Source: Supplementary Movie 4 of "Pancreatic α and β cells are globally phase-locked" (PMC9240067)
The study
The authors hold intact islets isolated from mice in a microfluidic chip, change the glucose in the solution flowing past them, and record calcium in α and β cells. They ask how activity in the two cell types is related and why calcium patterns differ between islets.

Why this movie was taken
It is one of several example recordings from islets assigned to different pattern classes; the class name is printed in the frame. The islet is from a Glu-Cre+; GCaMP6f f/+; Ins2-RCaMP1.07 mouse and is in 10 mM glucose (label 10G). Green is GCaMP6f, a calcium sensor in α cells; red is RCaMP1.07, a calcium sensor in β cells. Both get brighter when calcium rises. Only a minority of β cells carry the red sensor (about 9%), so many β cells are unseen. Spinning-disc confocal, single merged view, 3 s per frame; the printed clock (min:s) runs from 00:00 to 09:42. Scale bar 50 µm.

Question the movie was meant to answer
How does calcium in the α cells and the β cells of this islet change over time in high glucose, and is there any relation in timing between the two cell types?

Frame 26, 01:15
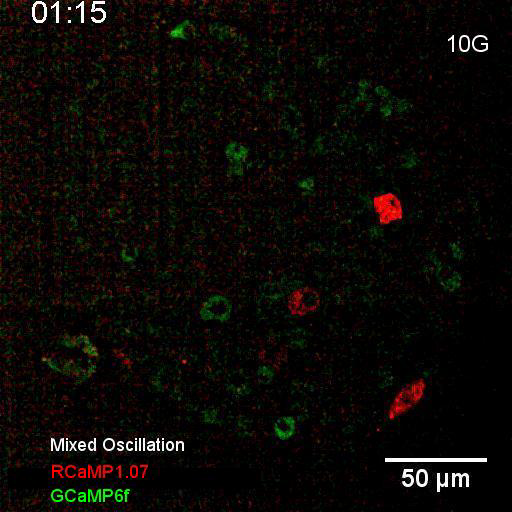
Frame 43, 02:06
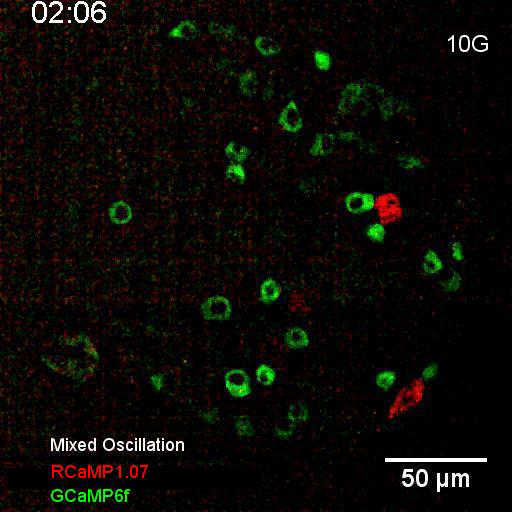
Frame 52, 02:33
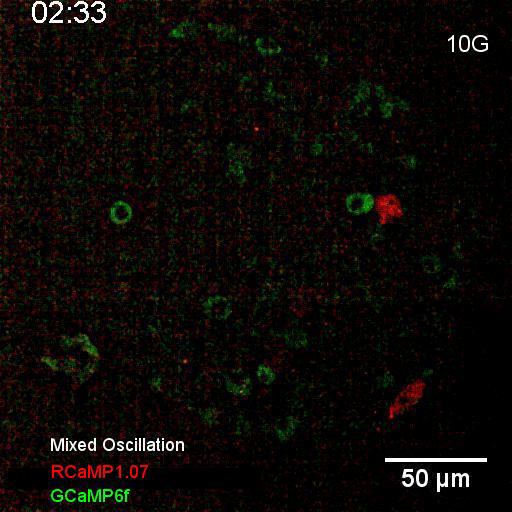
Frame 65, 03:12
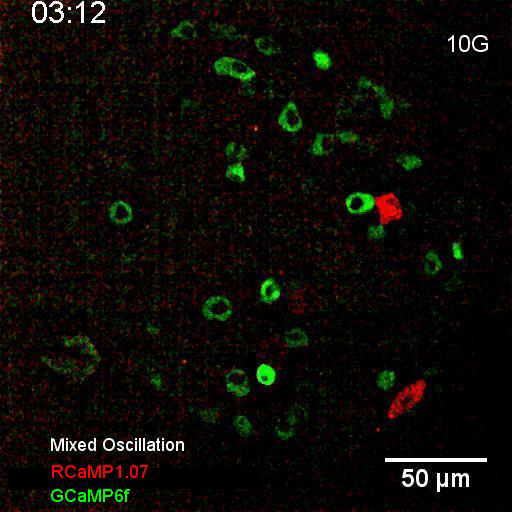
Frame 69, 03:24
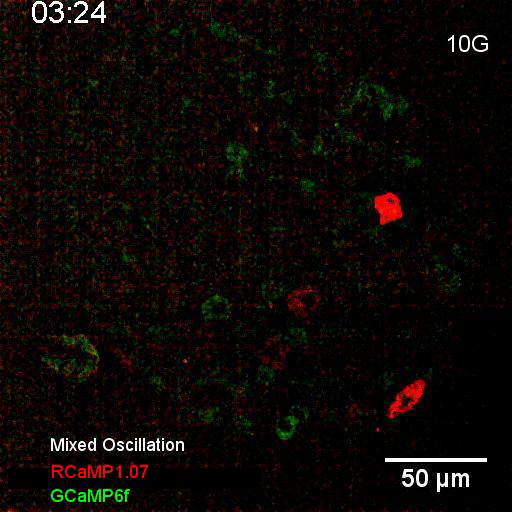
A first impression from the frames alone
The cycle without a short β pulse is shorter, as if the rest clock starts from the end of the last pulse. Seen: successive long-pulse onsets are about 80-90 s apart when a short pulse intervenes (01:12, 02:39, 04:06, 05:30; 06:33, 08:03, 09:24), but about 63 s apart when it is missing (05:30 to 06:33). The longer rest is about 27-36 s in both cases. Inference: an independent slow metabolic clock with fast bursts riding on it should have held the long-to-long interval near 85 s. Instead the short pulse seems to postpone the next long pulse by roughly its own duration plus the lapse, so β recovery is reset by activity. The opening phase (00:03, dip at 00:21, fall by about 00:39, next onset 01:12) may be a second, incomplete case. With only one clear omission, this is a lead.

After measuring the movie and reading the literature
Skipping a short β pulse shortens the cycle
In one mouse islet whose β cells usually alternate a long and a short calcium pulse, the one time the short pulse was skipped the next long pulse came about 23 s early after a rest of ordinary length; this fits the paper's own α–β model, but a single event cannot show the cause.

What cannot be tested comes first: there is one omission in one islet, no evoked pulse and no metabolic signal, so timing is shown but cause is not.

The islet alternates long and short β-cell calcium pulses, each followed by an α-cell burst. Five of five long-to-long intervals containing a short pulse last 81-90 s (mean 85.8, SD 3.4); the one without lasts 63 s. The short pulse is clearly missing in three of five labelled β cells; one is too noisy and one follows short pulses too weakly to judge. Drift and repeated frames do not explain it, and the published trace has the same gap. The observation stands.

The reader proposed that rest runs from the end of the last pulse. From the free α burst, which starts near β shut-off, to the next long pulse is 31.5 s after the omission and 23-37 s in the six other cases; removing the slow drift predicts 29.3 s. From the last β onset it is not constant (63 vs 39-48 s). The advance persists, which a rigid 86-s clock would not give. However, the only independent test in this movie failed to decide: in the five regular cycles the relation between successive delays has slope -0.5, SE 0.9, compatible with both reset and clock.

The reader missed the α side. Normally the α burst after a long β pulse is cut when β fires again. Here β did not, and in 20 of 21 α regions the burst duration was nearer that region's free bursts than its truncated ones. So one fast α-β cycle was left out, followed by an ordinary slow one. The paper describes mixed islets this way: combinations of fast and slow cycle pairs, with varying numbers of fast transients before a free one. Its published equations with noise I added give shorter one-event than two-event complexes (39 vs 87 s) and similar waits after the last event (39 vs 42 s). The model's 39 s is far from the observed 63 s, and fewer events make a shorter complex almost by construction, so this is qualitative support only.

Oscillators reset by calcium events are also known from islet modelling. Whether α cells choose the branch, β cells recover on their own, or a brief cycle lost its short pulse cannot be separated. The opening phase is not a second case, and Movies 1-3 contain no mixed rhythm. Verdict: a real event, plotted but unremarked in the paper, favouring reset over a rigid clock (about 70%), of low to modest interest.

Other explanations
1. Rigid independent slow clock (~86 s) with bursts riding on it. Against: predicts 416 s, seen 393 s; with SD 3.4-6 s a minimum <=63 s among six has P<0.001, and the shift is kept. For: SD comes from five intervals only, at SD 9 s P=0.03; the within-cycle slope does not exclude it. About 8%.

2. A slow oscillator that jittered, the short pulse being lost because the cycle was brief (reverse causation). Mildly against: long onset to first α onset was ordinary (31.5 s; others 29.7-36.2), and so was the rest. With one event, order of cause cannot be settled. About 19%.

3. β-intrinsic recovery (Ca2+, ER, ATP) reset by activity, α only following. Equal fit; it is a version of the reset reading, inside the 70%.

4. Splice, dropped frames, focus, saturation. Against: continuous clock, negligible drift, unsaturated b3 and b5 agree, Fig. 3f plots it. A cut made before both products cannot be excluded. About 3%.

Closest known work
Nearest: PMC9240067 (source; opened). Same: trace plotted, fast/slow cycle chain, model implying the shorter complex. Left as new: only the interval comparison around one omission.

PMC6364940 (opened): in the integrated oscillator model an IP3-evoked Ca2+ pulse resets the slow islet oscillator, advancing or delaying it by phase; random muscarinic pulses synchronise islets. Differs: imposed pulses, minutes-long periods, no spontaneous omission.

PMC8021717 (opened): fast oscillations superimposed on slow ones, densest at slow maxima. Differs: the passages read do not ask whether fast pulses reset the slow component.

PMC5767697 (abstract only): light-activated β cells suppress α cells via δ cells; bears on α truncation, not β timing.

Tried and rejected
- Timer from last pulse onset: rejected (39-48 vs 63 s).
- Within-cycle test of reset (slope 0) versus clock (slope -1) in five regular cycles: -0.5, SE 0.9; inconclusive. Adding the opening cycle gives -0.2 but that cycle cannot be classed.
- Opening phase as a second case: β rises at 0-3 and 24 s, then 72 s; 24-to-72 (48 s) fits, but the recording starts mid-sequence. Not counted.
- Drift in rest (35 to 23 s): removing it does not make the omission an outlier (31.5 vs 29.3 expected).
- At α thresholds 0.25-0.35 the free α onset after 288 s shifts by several seconds or fails to resolve, because two bursts lie close.
- Splice, drift, saturation: no sign.
- b4 and b2 cannot confirm the missing pulse.
- Simulation stub in a check never ran; a check replaces it.
- Replication in Movies 1-3: none possible.

